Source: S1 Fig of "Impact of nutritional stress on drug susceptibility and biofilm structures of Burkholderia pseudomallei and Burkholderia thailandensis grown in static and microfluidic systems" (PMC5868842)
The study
The authors grow two related Burkholderia species in full-strength or 10-fold diluted modified Vogel and Bonner's medium (MVBM), with or without antibiotics, and examine drug susceptibility and biofilm structure under static and flow conditions.

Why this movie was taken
It is the no-antibiotic control in full-strength MVBM for the flow experiments testing ceftazidime. B. thailandensis E264 was left to adhere in a Bioflux microfluidic channel for 2 h without flow, then given fresh medium at 0.5 dyn/cm2 and 37 °C. The companion movies show ceftazidime treatment and diluted medium. This is a single panel of automated bright-field microscopy at 200× magnification, with no stain or fluorescent marker, so grey levels are transmitted light. Images were taken every 10 min; the clock at top left (hours:minutes) runs from 08:00 to 24:00. No scale bar is visible in the first and last frames.

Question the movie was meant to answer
How do the shape of the bacteria and their coverage of the channel change, if at all, between 8 and 24 h under flow without antibiotic?

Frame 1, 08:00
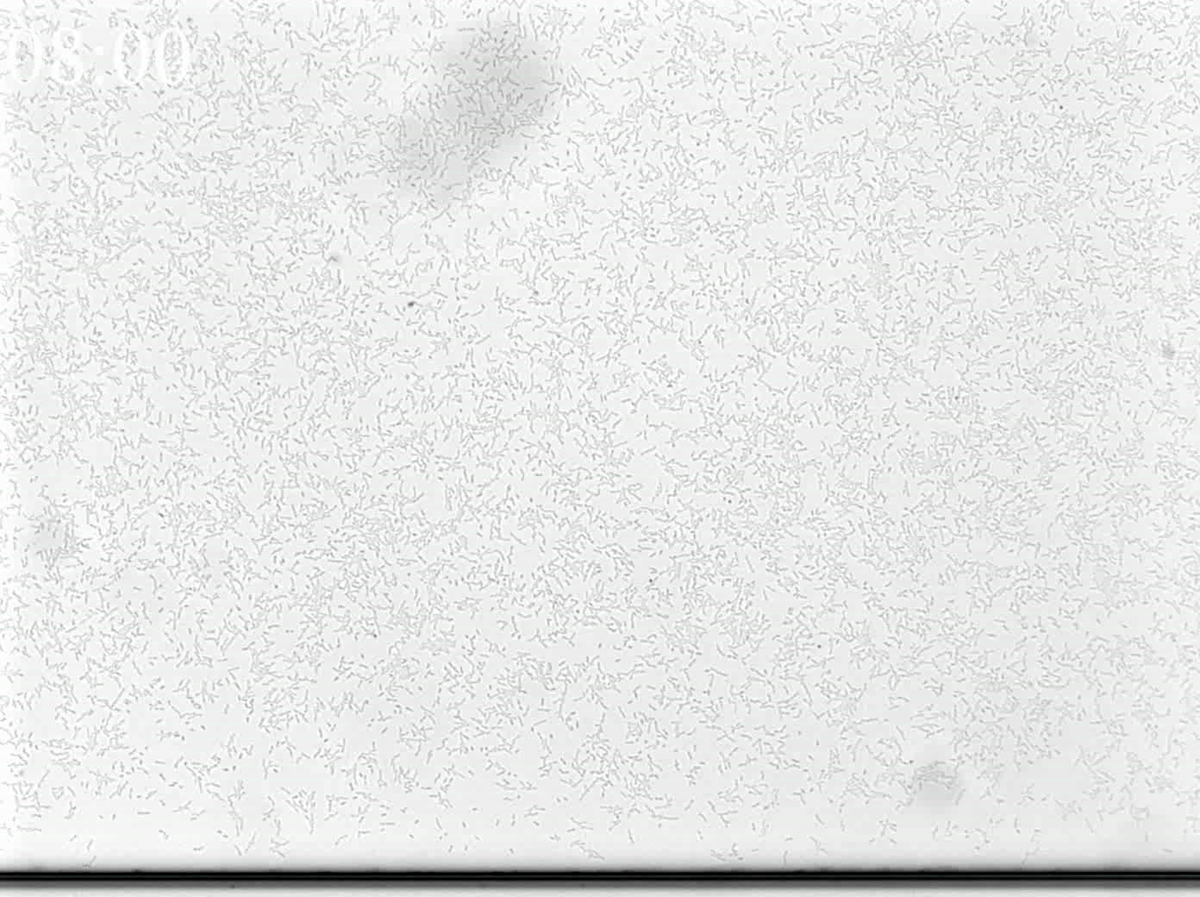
Burkholderia thailandensis E264, a Gram-negative rod, is colonising the floor of a microfluidic channel as a sparse layer one cell thick. Cells that attached during the 2 h without flow now live on a surface continuously washed with full-strength medium: flow brings nutrients and carries away waste and loosely held cells, so coverage reflects growth and attachment minus detachment. In other bacteria, pili, flagella and adhesins secure the first contact, and secreted polysaccharide later binds cells into a biofilm; none of these is visible in unstained bright field. Rods normally elongate and divide at midcell. Ceftazidime blocks the septum-building enzyme PBP3 in many Gram-negatives, producing filaments, so this drug-free control shows what shape and coverage look like with division intact.

At 08:00 the cells are mostly short, separate rods, with some end-to-end pairs and short, bent chains that are probably daughters still touching after division. No long filaments stand out, consistent with normal septation. Thousands of cells lie in loose clusters with bare surface between them and no clear stacking, so this is early colonisation rather than a mature biofilm. They point in many directions, so the gentle shear has not aligned them. Cells thin out beside the side wall, perhaps because fewer settled there.

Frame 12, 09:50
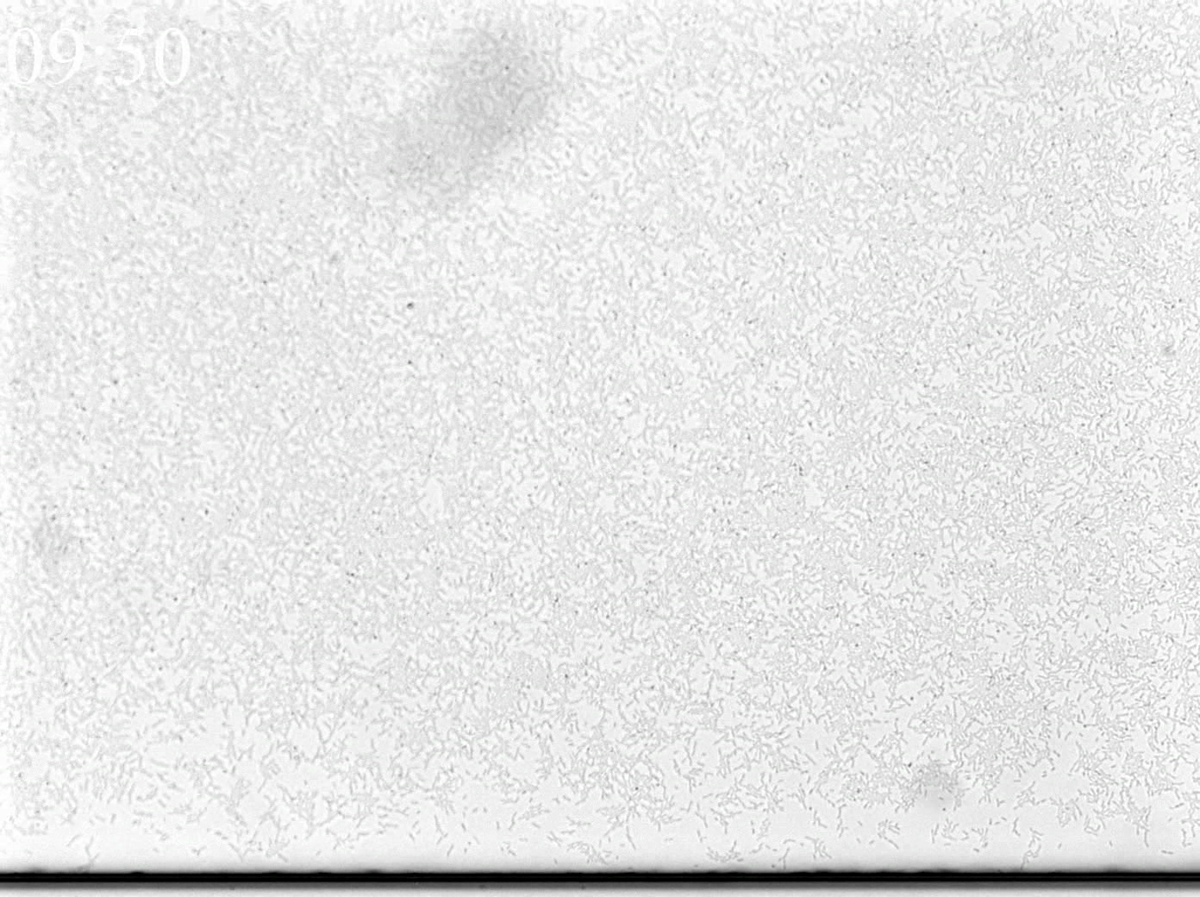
The attached population is growing faster than flow removes it, and its clusters are merging into a nearly continuous, lace-like layer. Bare patches shrink steadily from 08:00 to 09:50. Because the filling occurs around existing clusters, division of attached rods with daughters staying beside their parents is probably the main source, though cells arriving in the flow could add to it. Softer focus makes some rods look thicker, so part of the apparent gain in coverage is optical, but the closer packing in sharp areas is real.

Individual cells are still short rods with no obvious filaments, so septation is keeping pace with elongation. The margin beside the wall also gains cells but stays sparser, as expected if it started with fewer founders. Small dark points become more common late in the interval; these may be crowded rods tipping on end, as in *Vibrio cholerae* biofilms, or cells lying over others, but bright field cannot distinguish these from debris.

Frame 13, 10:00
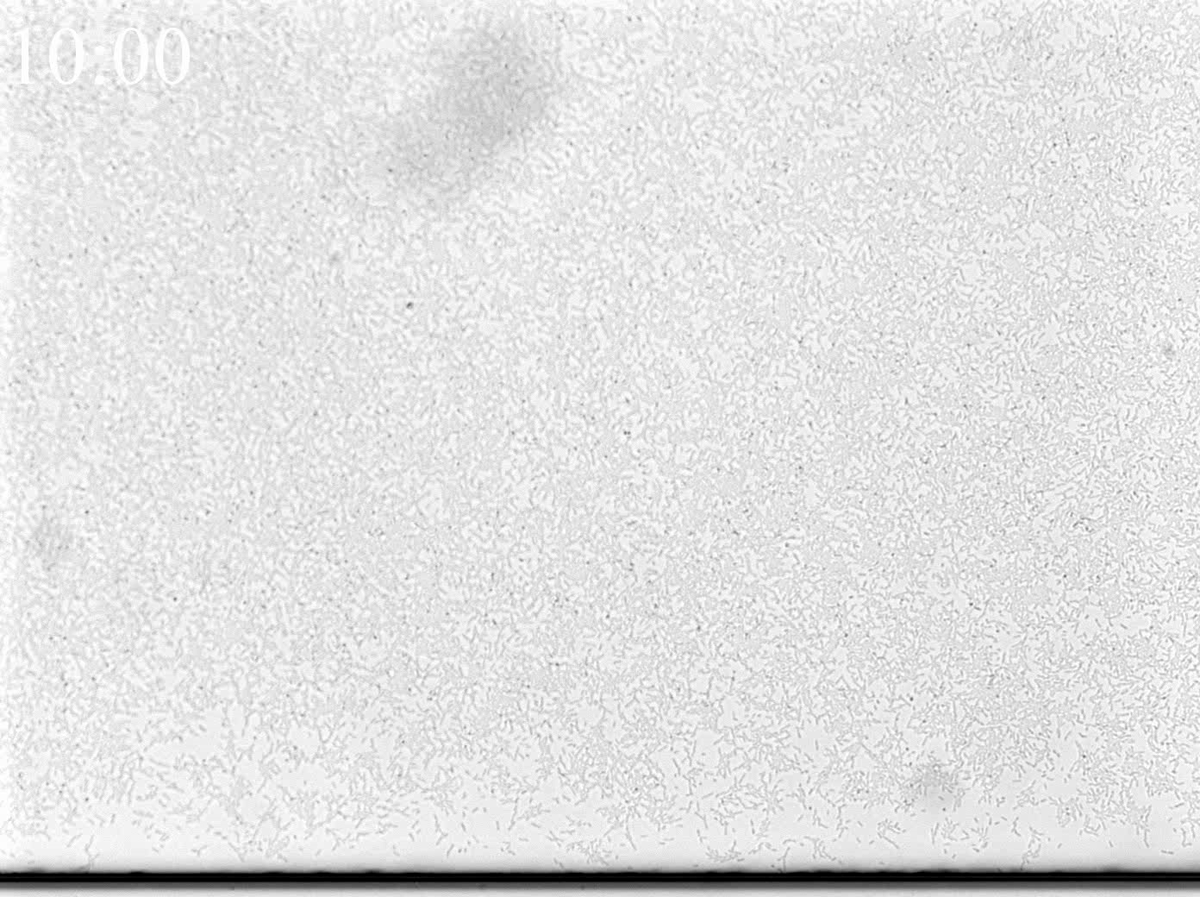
The layer continues to fill in by a small step, as expected if growth comes mainly from division: ten minutes is probably well short of one doubling for *B. thailandensis* in this medium, so only a fraction of the rods would divide between frames. Gaps at least a rod length wide shrink from about 15 to 10% of the area away from the wall. The focus has sharpened, which would make rods look thinner and gaps wider, so this gain is real. Larger bare patches keep their place while their edges close in, so most attached cells are holding their positions against the shear, with no sign of sheets of cells peeling off or sliding downstream.

Several dark points stay at the same spots among the rods while others newly appear. The persistent ones must be attached, but whether they are upright rods, overlying cells or trapped debris remains open. Rods are still short and variously oriented, with no obvious filaments, and the margin beside the wall remains sparse.

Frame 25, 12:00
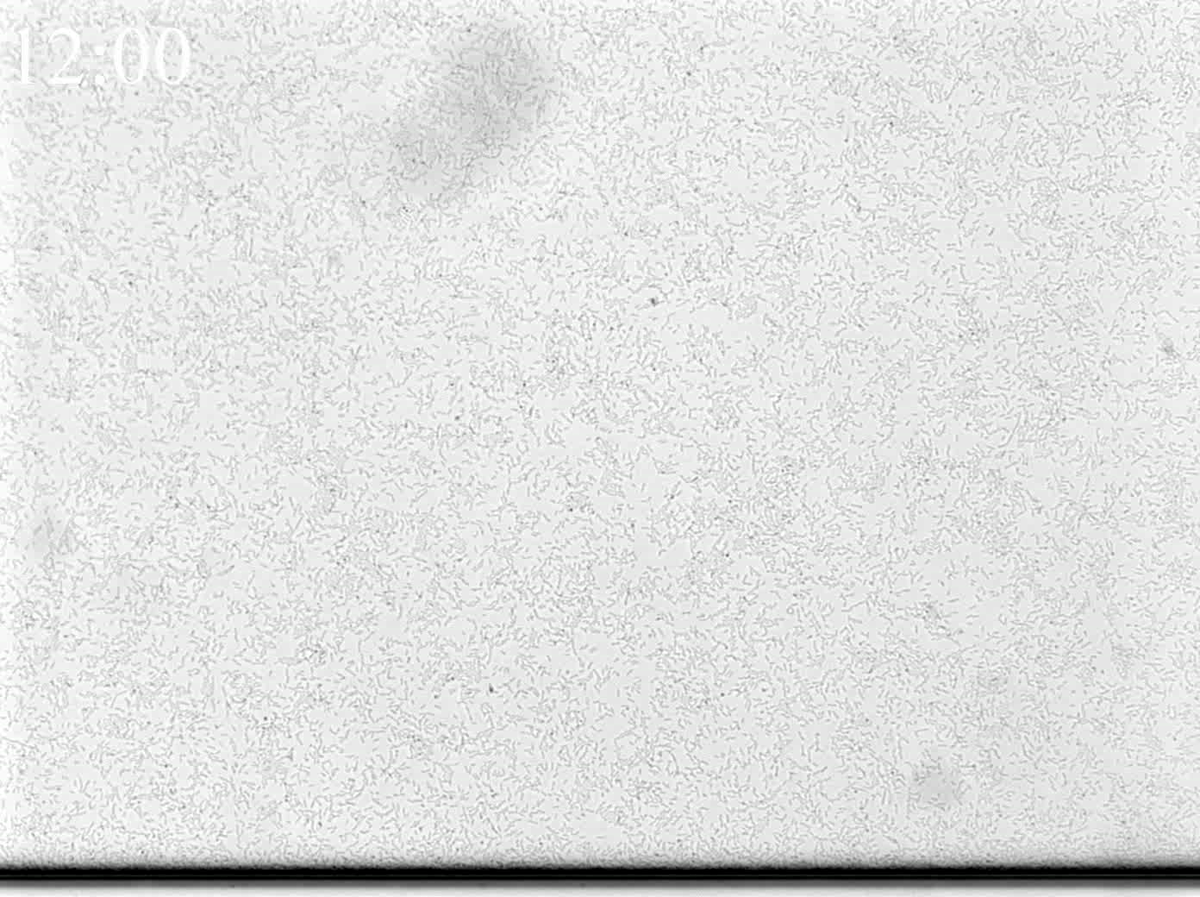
The layer reaches its densest state and then goes into net loss: detachment now outpaces division and new attachment. Away from the wall the rods pack into an almost continuous mat by about 10:20–10:30, when gaps a rod length wide cover only about 5% of the surface. The gaps reopen from about 10:50, reaching about 10% at 11:00, 24% at 11:30 and 36% at 12:00, when many rods stand apart on bare surface. The focus was sharp throughout, so the gaps are real.

The margin beside the wall lags behind. It fills fastest from 10:20 to 11:00 and is fullest at about 11:10–11:20, when the open channel is already thinning, and only then begins to empty. Cells therefore probably arrived there from elsewhere; some of the rods leaving the open floor may have resettled beside the wall, where shear should be weaker.

Loss is scattered rather than sheet-like, suggesting that cells leave singly or in small groups. Weakly anchored daughters may be washed off, or cells may disperse actively; in *Pseudomonas aeruginosa*, dispersal is tied to cyclic-di-GMP levels (PMC7148300). Some small, dark-speckled clusters persist through the thinning, perhaps better-anchored aggregates. Remaining cells are still short rods or short chains, as long as before, without obvious filaments, so this loss is not accompanied by a visible division block.

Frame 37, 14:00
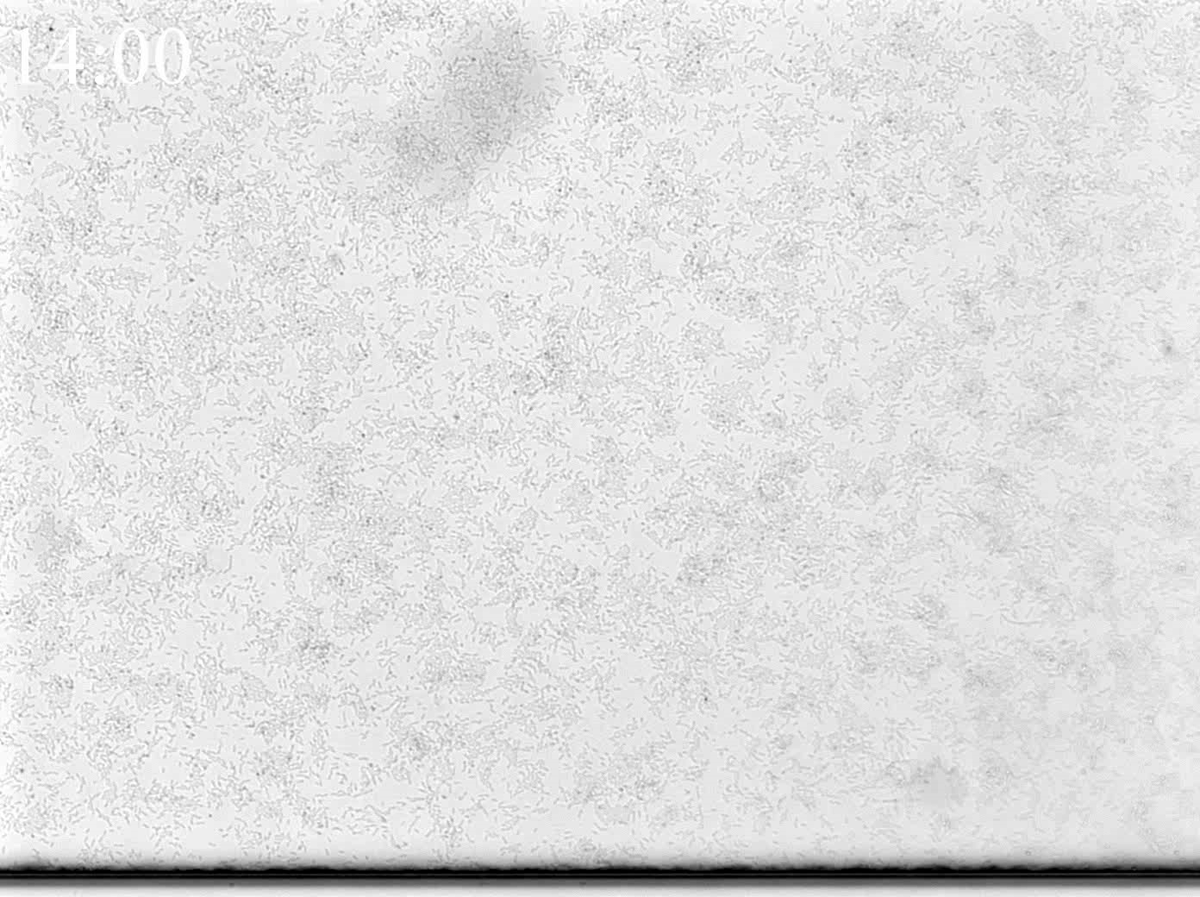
The layer is shifting from an even scatter of rods to microcolonies separated by barer surface, so growth and retention are now concentrated at local sites. Net loss continues at first: gaps a rod length wide still cover about 40% of the floor away from the wall at 12:30–13:00, then shrink slowly to about 34% by 14:00 as growth overtakes removal again. From about 13:00 compact clusters stand out, and by 14:00 they are darker and more crowded. They lie largely where the layer was already densest at 12:00, but bear little relation to the full mat of 10:40. The thinning therefore set the pattern, which supports my guess that surviving groups were better anchored. Daughters are probably staying beside their parents, perhaps held by secreted matrix, while more exposed single cells wash away; rods crawling together could also contribute.

Dark points now gather mainly inside clusters, favouring tipped or overlying cells over debris there, and blurred patches elsewhere may be cells rising above the focal plane, although uneven focus contributes.

Rods between clusters remain mostly short, so division appears largely intact, but there are exceptions. One curved thread beside a bare patch lengthens in place by about half between 13:00 and 14:00, to roughly five rod lengths, and another extends from the edge of a cluster. Each is either a filament that is not dividing or a chain whose daughters have not separated.

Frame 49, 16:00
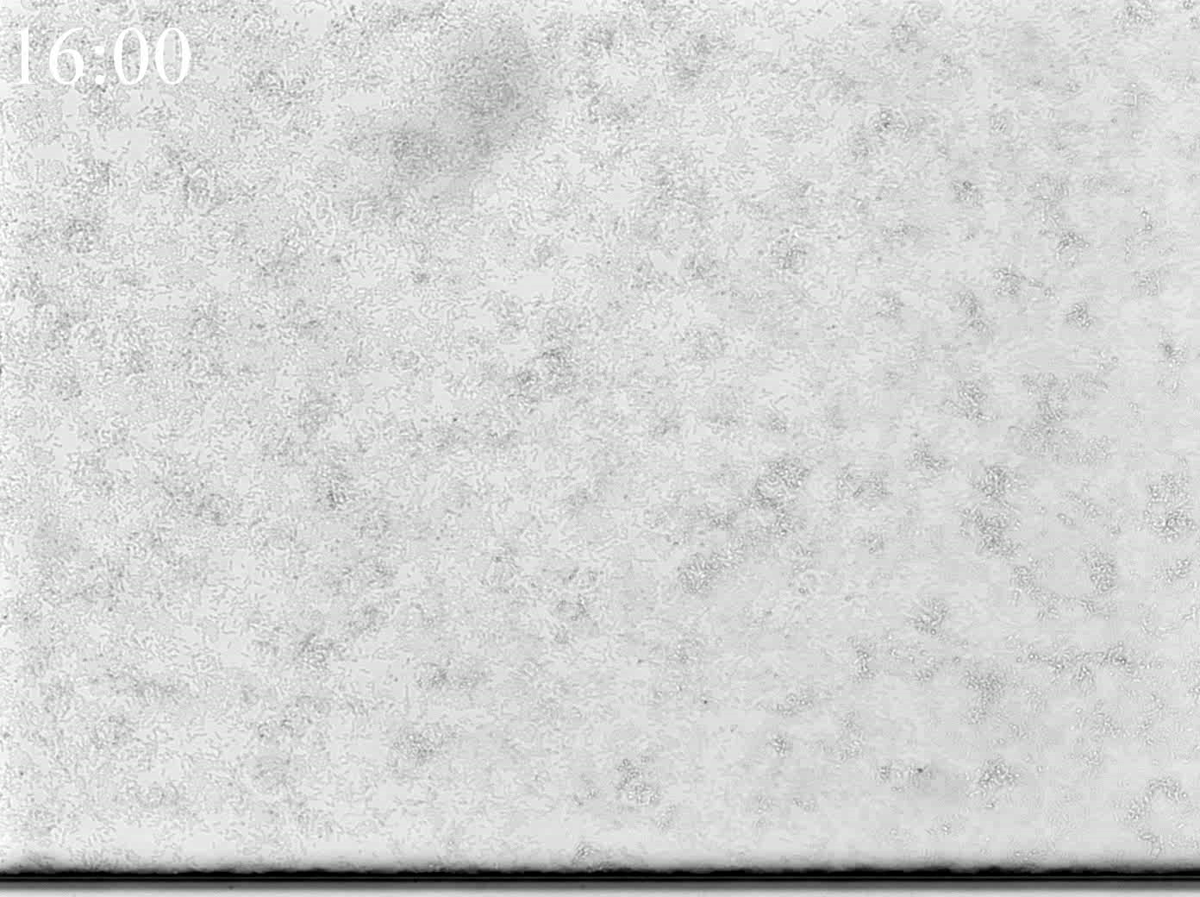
The microcolonies are thickening into small three-dimensional mounds, so attached cells are again accumulating faster than flow removes them. From 14:00 to 15:40 the clusters darken and widen gradually, and most keep their positions. This favours division with daughters retained, probably by secreted matrix, over rods crawling together, although recruitment from the flow could contribute. Near the side wall, several faint patches resolve by 16:00 into granular clusters of short, rounded cells, while neighbouring rods on the floor blur. Part of that last step is a focus change, but such a split in focus suggests that these cells sit above the basal layer, supporting my guess about the earlier blurred patches.

Cells also refill some ground between mounds until about 15:10, so the regrowth that began after 13:00 continues; after that, blur prevents a reliable estimate of coverage. The curved thread keeps its place beside its bare patch and can be followed to about 15:40 with little further lengthening, while the one at the cluster edge is lost among crowded cells. Such threads remain rare, and most resolvable cells are short, so division still appears largely intact.

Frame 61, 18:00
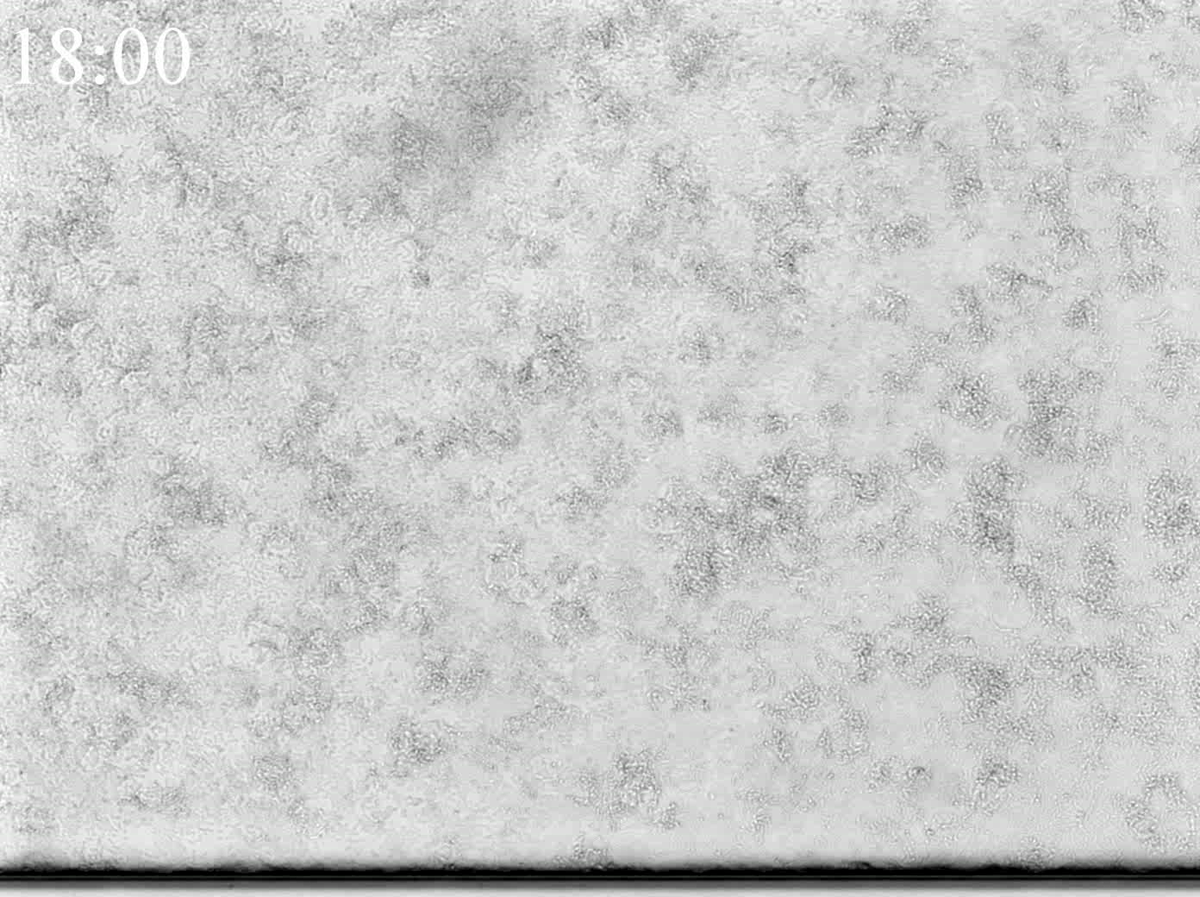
The microcolonies keep expanding and begin to fuse into larger, irregular aggregates, so local growth and retention still exceed removal by flow. Most founding clusters stay where they were at 16:00 while their edges creep outward and their centres darken. Near the middle of the channel, for example, several separate clusters now form one broad mass. This gradual thickening at fixed sites further supports division with daughters retained, probably by matrix, over migration or the arrival of large clumps, although single cells joining from the flow would be hard to see.

Granular, rounded cell outlines now fill the enlarged clusters, while rods on the floor between them blur. Focus has probably shifted upward, but the split strengthens the case for raised mounds. It also means that the smooth areas between mounds cannot be read as bare surface. No sheet-like loss is visible. A curved outline still marks where the longest thread lay, now along the rim of a smooth pocket; it may be the thread itself or the pocket's edge. I see no widespread filaments, but division is now harder to judge from cell shape.

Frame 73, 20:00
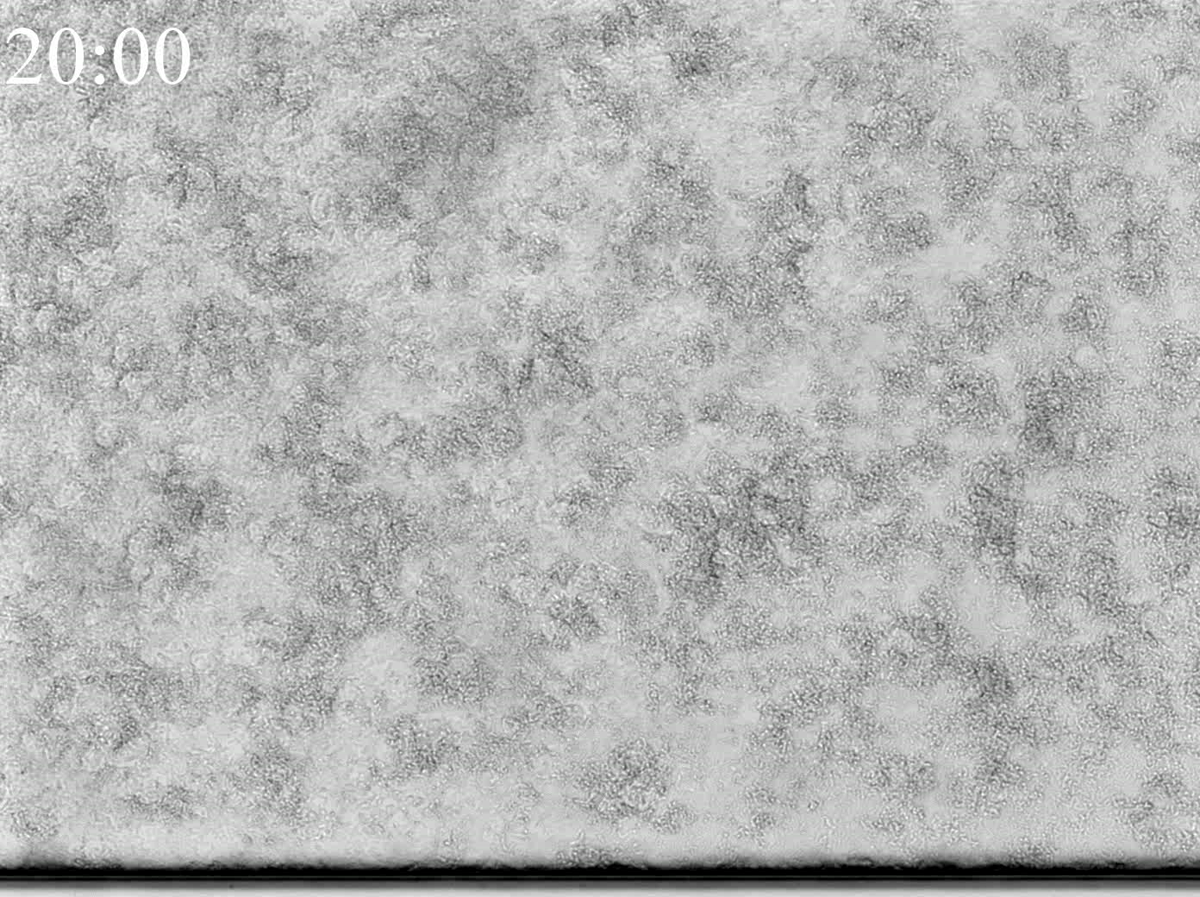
The biofilm is joining up into a continuous, branching network, as growth and retention outpace removal by flow across most of the surface. From 18:00 to 20:00 the aggregates darken and widen steadily, with no burst or pause. Bridges of granular, rounded cells now link neighbours that were separate, notably in the half of the channel nearer the side wall. The main masses stay in place, so growth from within, with daughters probably held by matrix, remains the best explanation.

The whole layer also dims by about a tenth, while the clear area beyond the wall loses only about 2%. The dimming therefore comes mainly from the biofilm, as expected if more stacked cells scatter light, and not from the lamp. It tracks accumulating cells but cannot be turned into a thickness.

Some smooth pockets persist between the branches, and they shrink mainly from their edges. They may hold a low, out-of-focus layer or be channels through which medium still reaches cells. No clump visibly breaks away. Filaments are not evident, but crowding now hides most cell lengths, so shape says little about division.

